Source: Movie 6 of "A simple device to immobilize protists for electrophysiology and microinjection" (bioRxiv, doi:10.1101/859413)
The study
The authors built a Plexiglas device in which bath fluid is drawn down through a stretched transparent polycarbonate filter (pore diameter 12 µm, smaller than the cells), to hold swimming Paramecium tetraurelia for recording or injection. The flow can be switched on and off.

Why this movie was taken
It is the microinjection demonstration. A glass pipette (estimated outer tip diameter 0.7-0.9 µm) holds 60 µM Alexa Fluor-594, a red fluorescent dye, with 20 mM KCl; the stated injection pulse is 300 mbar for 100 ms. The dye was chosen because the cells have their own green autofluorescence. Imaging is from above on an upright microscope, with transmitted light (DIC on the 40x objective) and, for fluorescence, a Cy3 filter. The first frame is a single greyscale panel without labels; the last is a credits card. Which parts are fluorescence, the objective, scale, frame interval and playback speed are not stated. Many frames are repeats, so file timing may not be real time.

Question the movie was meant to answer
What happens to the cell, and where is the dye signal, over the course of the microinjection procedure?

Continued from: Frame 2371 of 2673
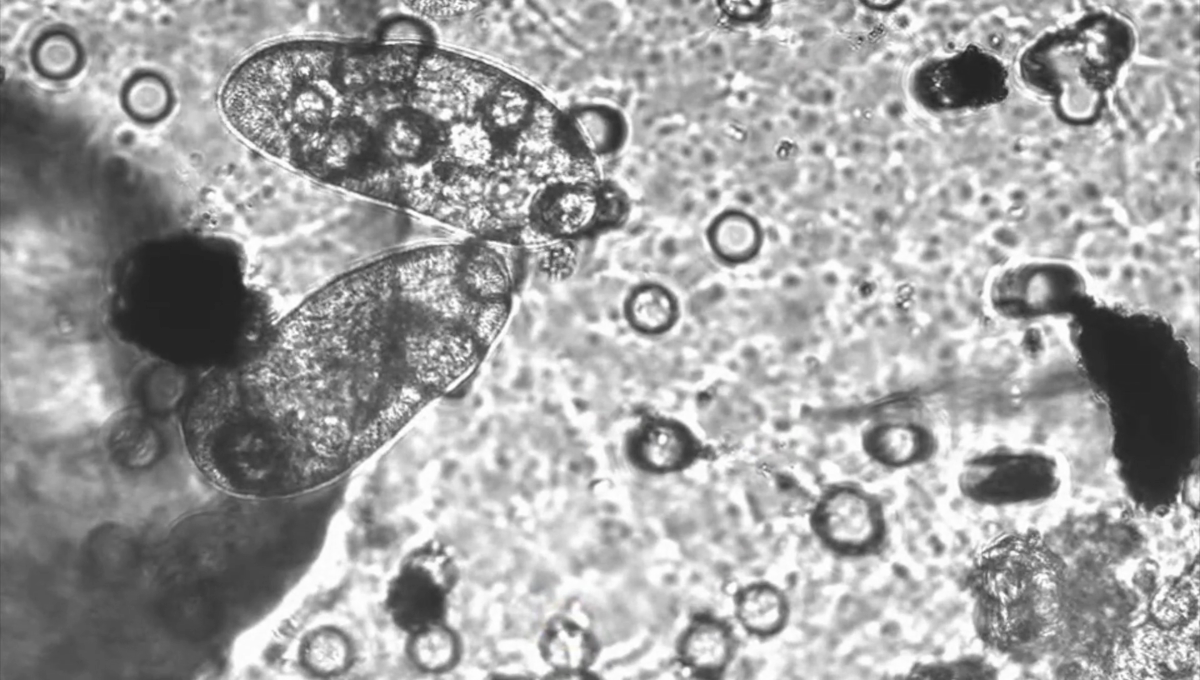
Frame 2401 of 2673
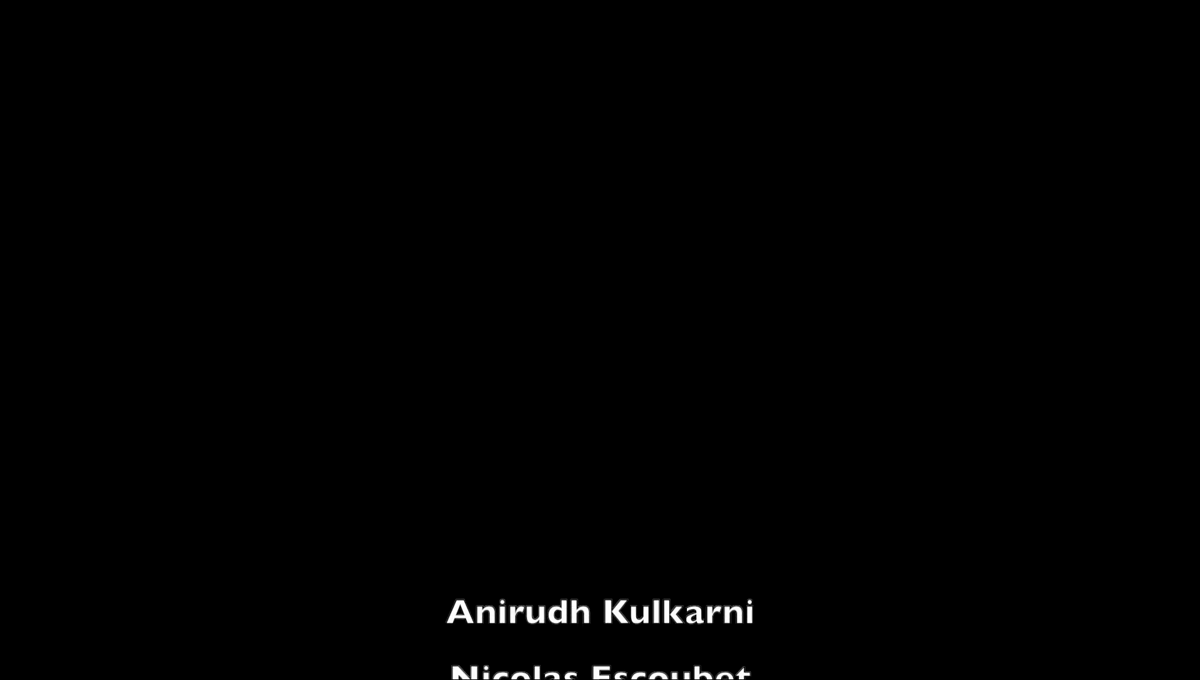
The *Paramecium* can no longer be followed, because the credits have replaced the recording; this darkness is an edit, not a change in the cell. When last seen, the injected cell was still on the filter with a continuous pellicle and granular cytoplasm, showing no swelling, bleb or mass trichocyst discharge.

Together, the movie shows a single bolus of Alexa Fluor-594 released at the tip, spreading through the cytoplasm up to the cell's outline, and still held there minutes after the pipette was withdrawn. A membrane that first sealed around the glass and then closed behind it is the simplest explanation, probably through calcium-triggered repair, though neither calcium nor the wound site was imaged.

The injected cell was never seen released from the flow, so ciliary beating, swimming, and longer survival or division remain untested. The identity of the dye-poor regions, probably food vacuoles, also stays open.

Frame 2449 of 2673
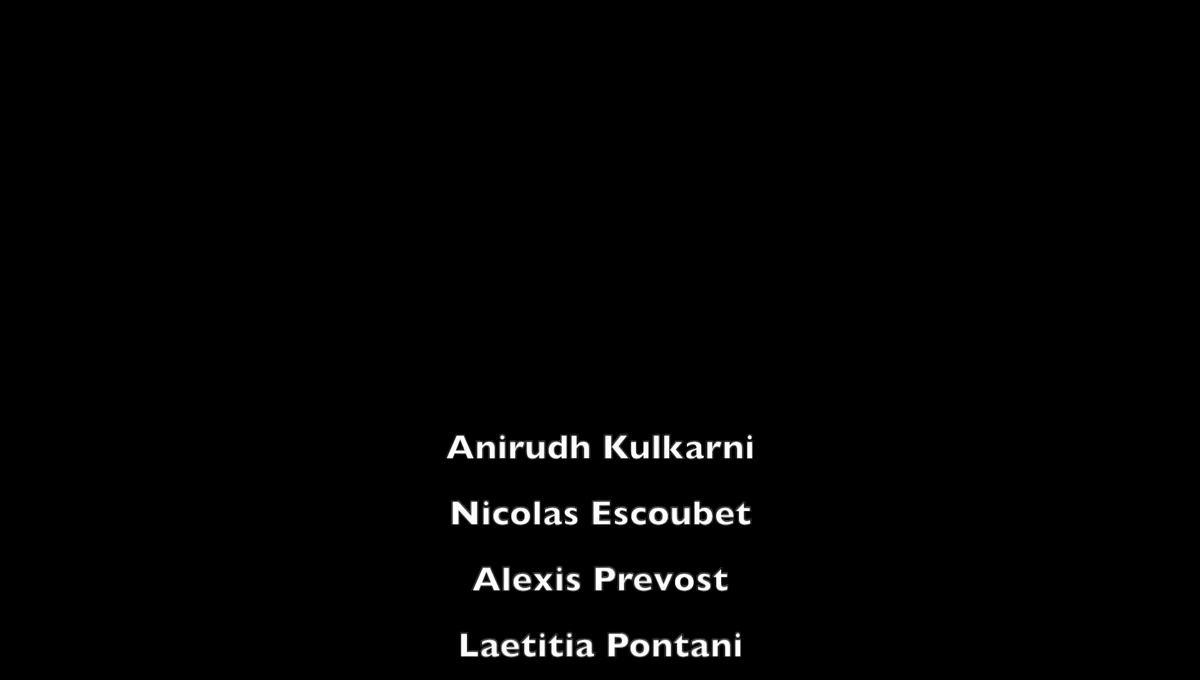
The *Paramecium* is out of view throughout this interval: only the scrolling credits are shown, so there is no new evidence about its membrane, its Alexa Fluor-594 or its movement. The conclusions stay where the recording left them. The injected cell kept the dye within its outline for minutes after the pipette was withdrawn and still had a continuous pellicle when last seen, which makes a resealed membrane likely. Whether it could beat its cilia normally, swim away or divide after the injection remains unknown.

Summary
*Paramecium* is one large swimming cell. Its pellicle separates a fluid, vacuole-filled cytoplasm from the bath, and here downward flow probably holds it on the filter. Playback speed is unknown, so times are frame numbers. As the pipette came down (about 26-36) the lower cell slid toward it and the tip crossed its margin, without visible blebbing or mass trichocyst discharge. A vacuole near the tip then drifted slowly (to about 611). At frame 625 Alexa Fluor-594 was almost entirely in the pipette; a compact bolus appeared at the tip at about 946. By 1255 dye had spread through the cytoplasm to the cell's outline, at similar speed in both halves, as diffusion predicts; by 1513 it was more even. Transmitted light (1567-1615) showed the cell intact around the glass. Withdrawal was hidden by a cut; by 1651 the cell lay turned and free of the pipette. After the "A few minutes later" caption, dye still filled it (1849-2155), suggesting that the membrane had resealed, probably by calcium-triggered repair, which was not imaged. Its pellicle looked continuous at 2209-2371. Dark intervals within the recording were imaging changes, apart from the fade at the cut (about 1631), and the recording gave way to credits by about 2376.

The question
The movie answers clearly where the dye was at each imaged stage, but only partly what happened to the cell. The dye began in the pipette (625), formed a bolus within the cell's silhouette (949), filled the cytoplasm without a visible plume (1255-1513), and remained within the outline minutes after withdrawal (1849-2155). The unpierced neighbour showed almost no glow above the bath, which argues against autofluorescence. The cell kept an intact outline before, during and after injection (307, 1567, 1651, 2371). Penetration is therefore well supported and resealing likely. The amount retained was not measured: the cell looked about 1.7 times brighter after the cut than before it, so exposure, focus, background or the dye load had changed, and it then dimmed by about 6%. Withdrawal itself, ciliary beating, free swimming and long-term survival were not shown.

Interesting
1. Two dye-poor bodies drifted about 5 µm each in opposite directions along opposite flanks (1849-2155), and single bodies drifted before injection (61-611) and after it (1101-1526). Slow cyclosis may persist throughout. Confidence is moderate for directed drift, low to moderate for circulation, because the shifts were small. Track vacuoles at a known frame rate before and after injection, with uninjected and cytoskeletal-inhibitor controls.

2. Rounded regions stayed dim while dye filled the surrounding cytoplasm (1255-2155). They moved relative to the filter and did not coincide with its pores, and one matched the size of a vacuole seen before injection. Food vacuoles are probable; contractile vacuoles are less likely because the regions drifted. Confidence in their identity is low to moderate. Label food vacuoles and DNA in separate channels, image in three dimensions and watch for contractile-vacuole cycles. The brightness step beside the tip (980-1513) instead followed shading beneath the cell.

3. The cell showed no mass trichocyst discharge, although puncture probably admits some calcium. Calcium entry may have stayed local, or repair may have been quick; local discharge could have been missed. Confidence is moderate for no mass discharge, low for the cause. Combine calcium imaging with injections at different bath calcium levels, measure dye loss, and use a trichocyst secretagogue to confirm that the cells can discharge.

